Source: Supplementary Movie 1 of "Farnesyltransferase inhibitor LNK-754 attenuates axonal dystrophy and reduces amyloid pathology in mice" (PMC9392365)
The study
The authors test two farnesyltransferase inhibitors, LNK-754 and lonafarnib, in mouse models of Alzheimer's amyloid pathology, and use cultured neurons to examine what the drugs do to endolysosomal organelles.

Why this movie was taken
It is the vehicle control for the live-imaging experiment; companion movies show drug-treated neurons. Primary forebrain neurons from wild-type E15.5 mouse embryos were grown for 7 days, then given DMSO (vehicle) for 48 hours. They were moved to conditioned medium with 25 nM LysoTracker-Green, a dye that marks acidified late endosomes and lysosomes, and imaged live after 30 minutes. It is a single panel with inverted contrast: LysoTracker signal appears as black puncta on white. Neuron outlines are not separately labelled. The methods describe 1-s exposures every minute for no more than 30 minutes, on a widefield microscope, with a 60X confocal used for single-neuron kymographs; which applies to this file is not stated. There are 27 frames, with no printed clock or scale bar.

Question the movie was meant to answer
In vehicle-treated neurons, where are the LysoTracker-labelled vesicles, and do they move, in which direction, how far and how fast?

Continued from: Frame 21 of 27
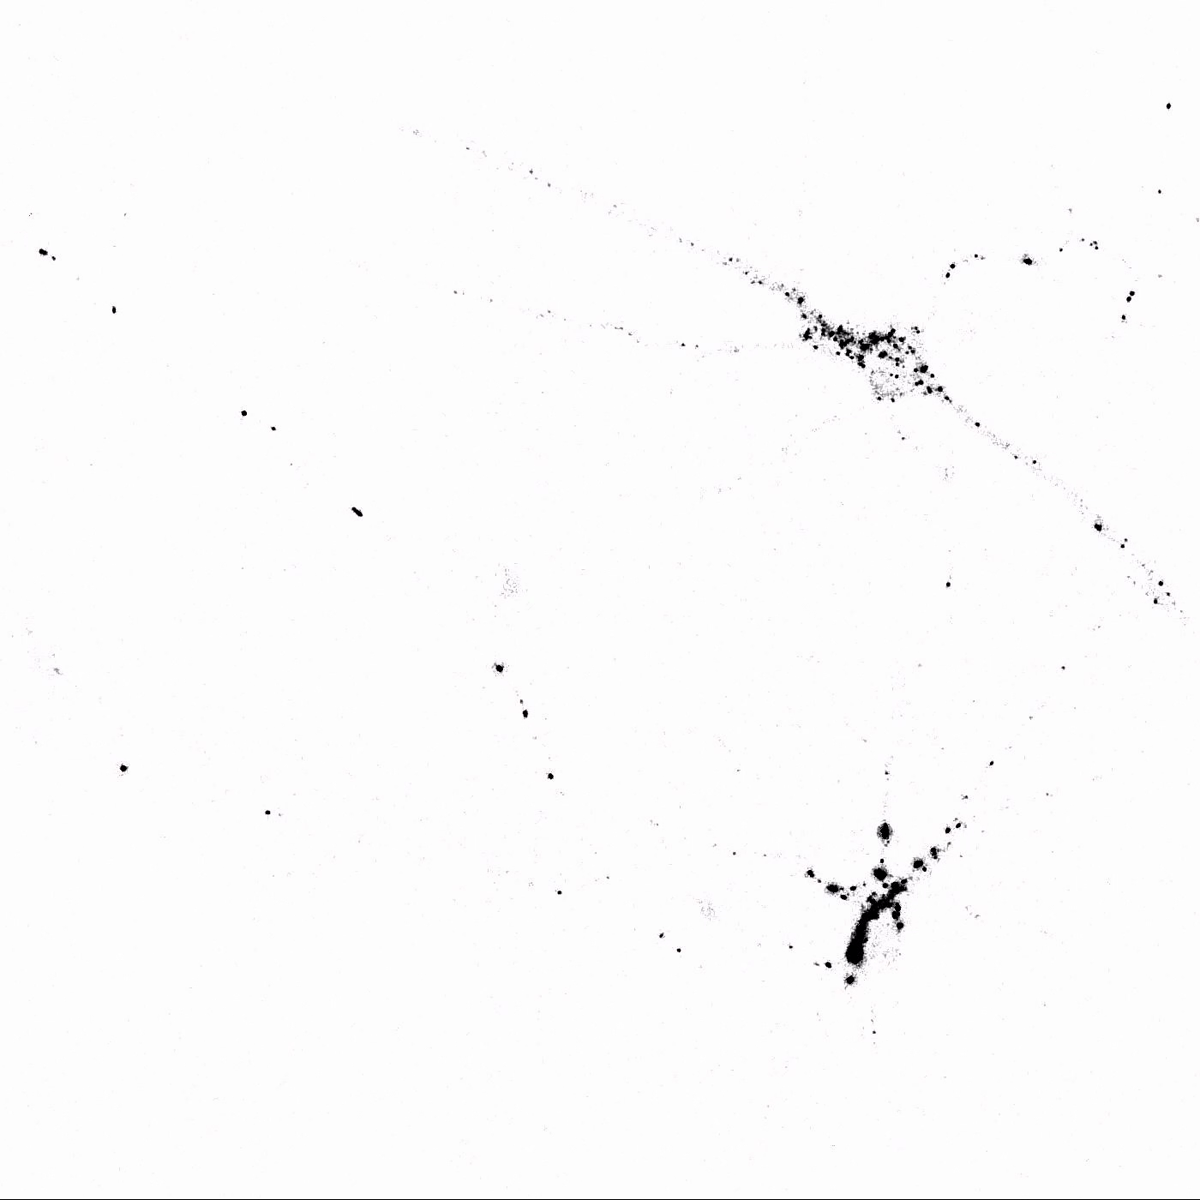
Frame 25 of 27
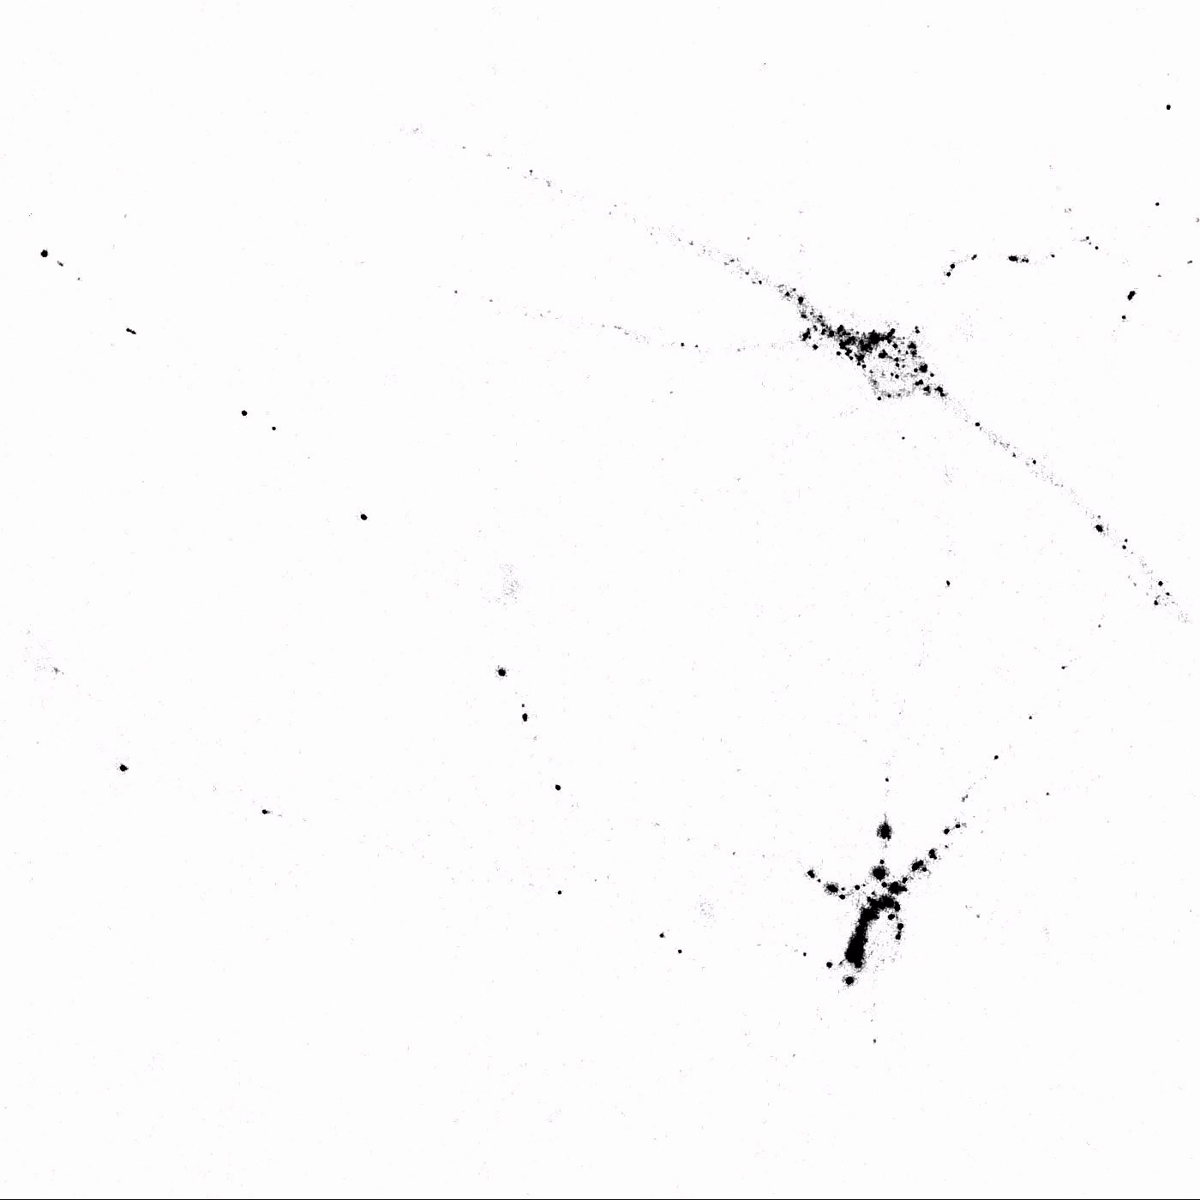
Individual acidic organelles keep starting and stopping along the neurites. The lone organelle drawn out at frame 21 becomes one compact punctum at the leading end of that streak, then nearly stops. No partner is left behind, so stretching or movement during exposure now fits better than two overlapping vesicles. A second lone organelle, farther back along the same line of puncta, makes the longest run of this interval and bends onto a new heading toward two puncta that stay fixed. In the isolated row, the leading vesicle still pulls ahead; the large organelle shifts only slightly.

On the upper cell's curved process, the large acidic body itself moves soma-ward, then spreads into a leading body and trailing puncta in the last two frames. A compact cluster being pulled apart by motors could do this, as could tubulation or fission; these images cannot separate them. The smaller punctum that preceded it has reached a parked one nearer the soma. Farther out, a touching pair closes into one elongated spot, which may be contact only.

Beside the lower cell, a small punctum appears between the joined pair and the soma, next to the dense mass, perhaps the overtaking vesicle arriving there. The slower one keeps moving cellward behind the pair, which remains joined. Both somatic pools broadly persist.

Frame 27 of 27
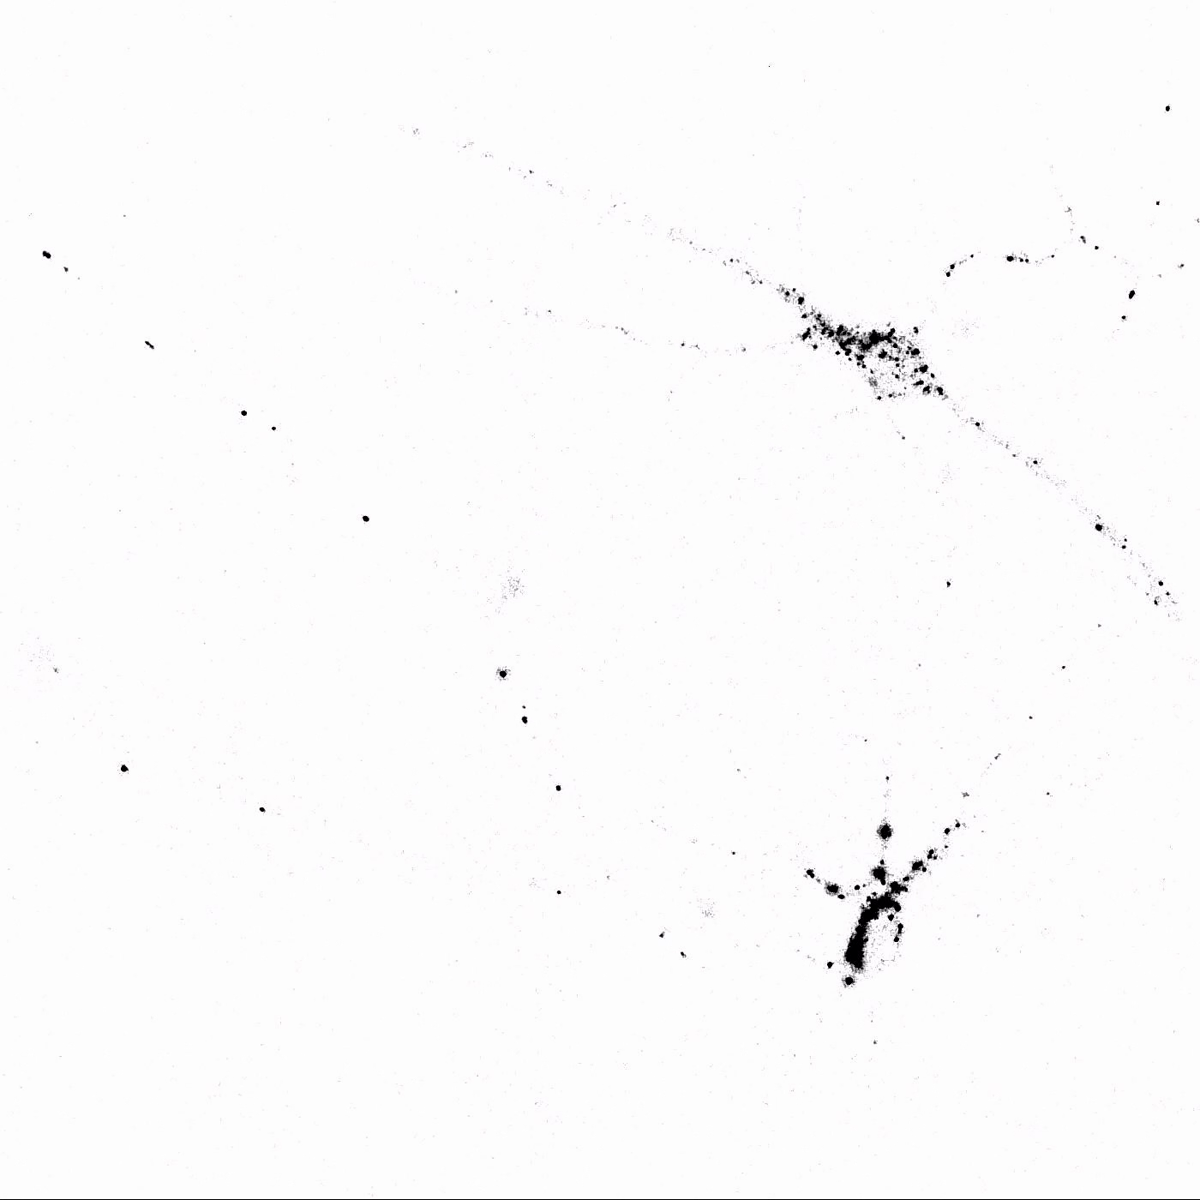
Directed runs continue in a few organelles while most stay parked. The lone organelle that turned after frame 21 advances in two similar steps toward the fixed puncta ahead of it, the clearest travel of this interval. It is drawn out along its heading each time, which fits motor pulling or movement during exposure. The other lone organelle, compact since frame 22, barely moves.

In the far row, a small vesicle and the larger body behind it edge along the same line. In the isolated row, even the leading vesicle nearly stalls. A separate isolated organelle, which had crept one way until about frame 23, is now backing up, so it can reverse as well as pause; opposing motors on one organelle could do this. In the lower cell's long branch, a previously compact punctum becomes a faint streak with little net shift, so stretching or focus change cannot be separated. The slower vesicle near this cell breaks into faint dots without visibly joining the pair ahead.

On the upper cell's curved process, the spread acidic body remains several adjoining puncta, with no clear dispersal. Both somatic pools persist. The vehicle baseline is thus a stable somatic reservoir with mostly parked neuritic organelles and a minority making intermittent, individual runs, soma-ward along the curved process; speed, and polarity in many neurites, remain unresolved.

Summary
These neurons hold most acidic late endosomes and lysosomes in place, while a minority travel individually along neurites: of 37 puncta outside the somata followed for at least 20 frames, 14 moved clearly. No clock is printed; one-minute spacing, if it applies, would make the movie about 26 minutes. The upper soma keeps its many small organelles, probably a perinuclear reservoir, and the lower cell keeps its dense acidic mass. By frame 9 the leading vesicle of the isolated row has left its partner; it advances until about frame 25, then nearly stalls. The large organelle behind it moves in small separate shifts, the largest at frames 13–16. Several contacts are passing encounters: vesicles emerge beyond parked ones by frames 15 and 19. Another contact lasts: beside the lower cell, a vesicle meets a parked one at frame 18 and they stay joined to frame 27, a candidate docking or fusion. On the upper cell's curved process a large acidic body moves soma-ward from about frame 19 and splits at frames 24–25. Independent starts and stops beside fixed neighbours favour intermittently engaged motors over drift.

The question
Partly answered. LysoTracker-positive organelles crowd two cell bodies and their proximal processes, and line neurites sparsely. A minority move. On the curved process, which reaches the upper soma, the longer runs are soma-ward. Beside the lower cell, all clear runs are toward it, although whether that neurite belongs to the cell is unproven. Other processes carry both directions: in the lower cell's longest branch one organelle runs outward overall while another moves in, and in a thin process of the upper cell one reverses outward at frames 7–12. The longest net shift of an unambiguous organelle is about two-thirds of the upper soma's length; the faint vesicle beside the lower cell goes farther if it is the same one before and after its overlap at frames 16–18. Without scale or confirmed timing, speed is not measurable, and brief fast runs could be missed.

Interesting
1. Axon-like and dendrite-like traffic. The isolated row, one-way lone organelles and far row lie along a dotted path that, averaged over the movie, joins the track entering the lower cell's edge, and their clear runs head that way. A second path, carrying the organelle that later reverses, appears to converge on it. With the curved process, this looks like biased, perhaps retrograde, axonal transport, against two-way movement in dendrite-like branches. In other work axonal microtubules are almost entirely plus-end-out, dendritic ones are mixed, and dendritic late endosomes move about equally both ways (PMC10035078). Moderate confidence in the bias, low in a single axon; an incoming axon ending on the cell would reverse the reading. Test: a sparse membrane label, an axon-initial-segment marker and dynein inhibition.

2. Turning, passing and reversing. One lone organelle changes heading after frame 21, perhaps where its neurite joins the main path. In the far row, a small vesicle reaches a parked organelle by frame 16–17 and one lies beyond it from frame 19. Another isolated organelle slows as a dim vesicle creeps toward it from ahead, then backs up after frame 24. Moderate confidence in the movements, low in their causes. Test: faster imaging with labelled microtubules and photoactivated LAMP1.

3. Lower-cell clustering. Its acidic bodies appear to consolidate into a curved band, perhaps around the nucleus or through stress. Low confidence: the mass is saturated, and faint signal and background speckle rise throughout the movie, so display scaling, focus or further dye uptake could contribute. Test: nuclear, viability and LAMP1 labels, with confocal stacks.

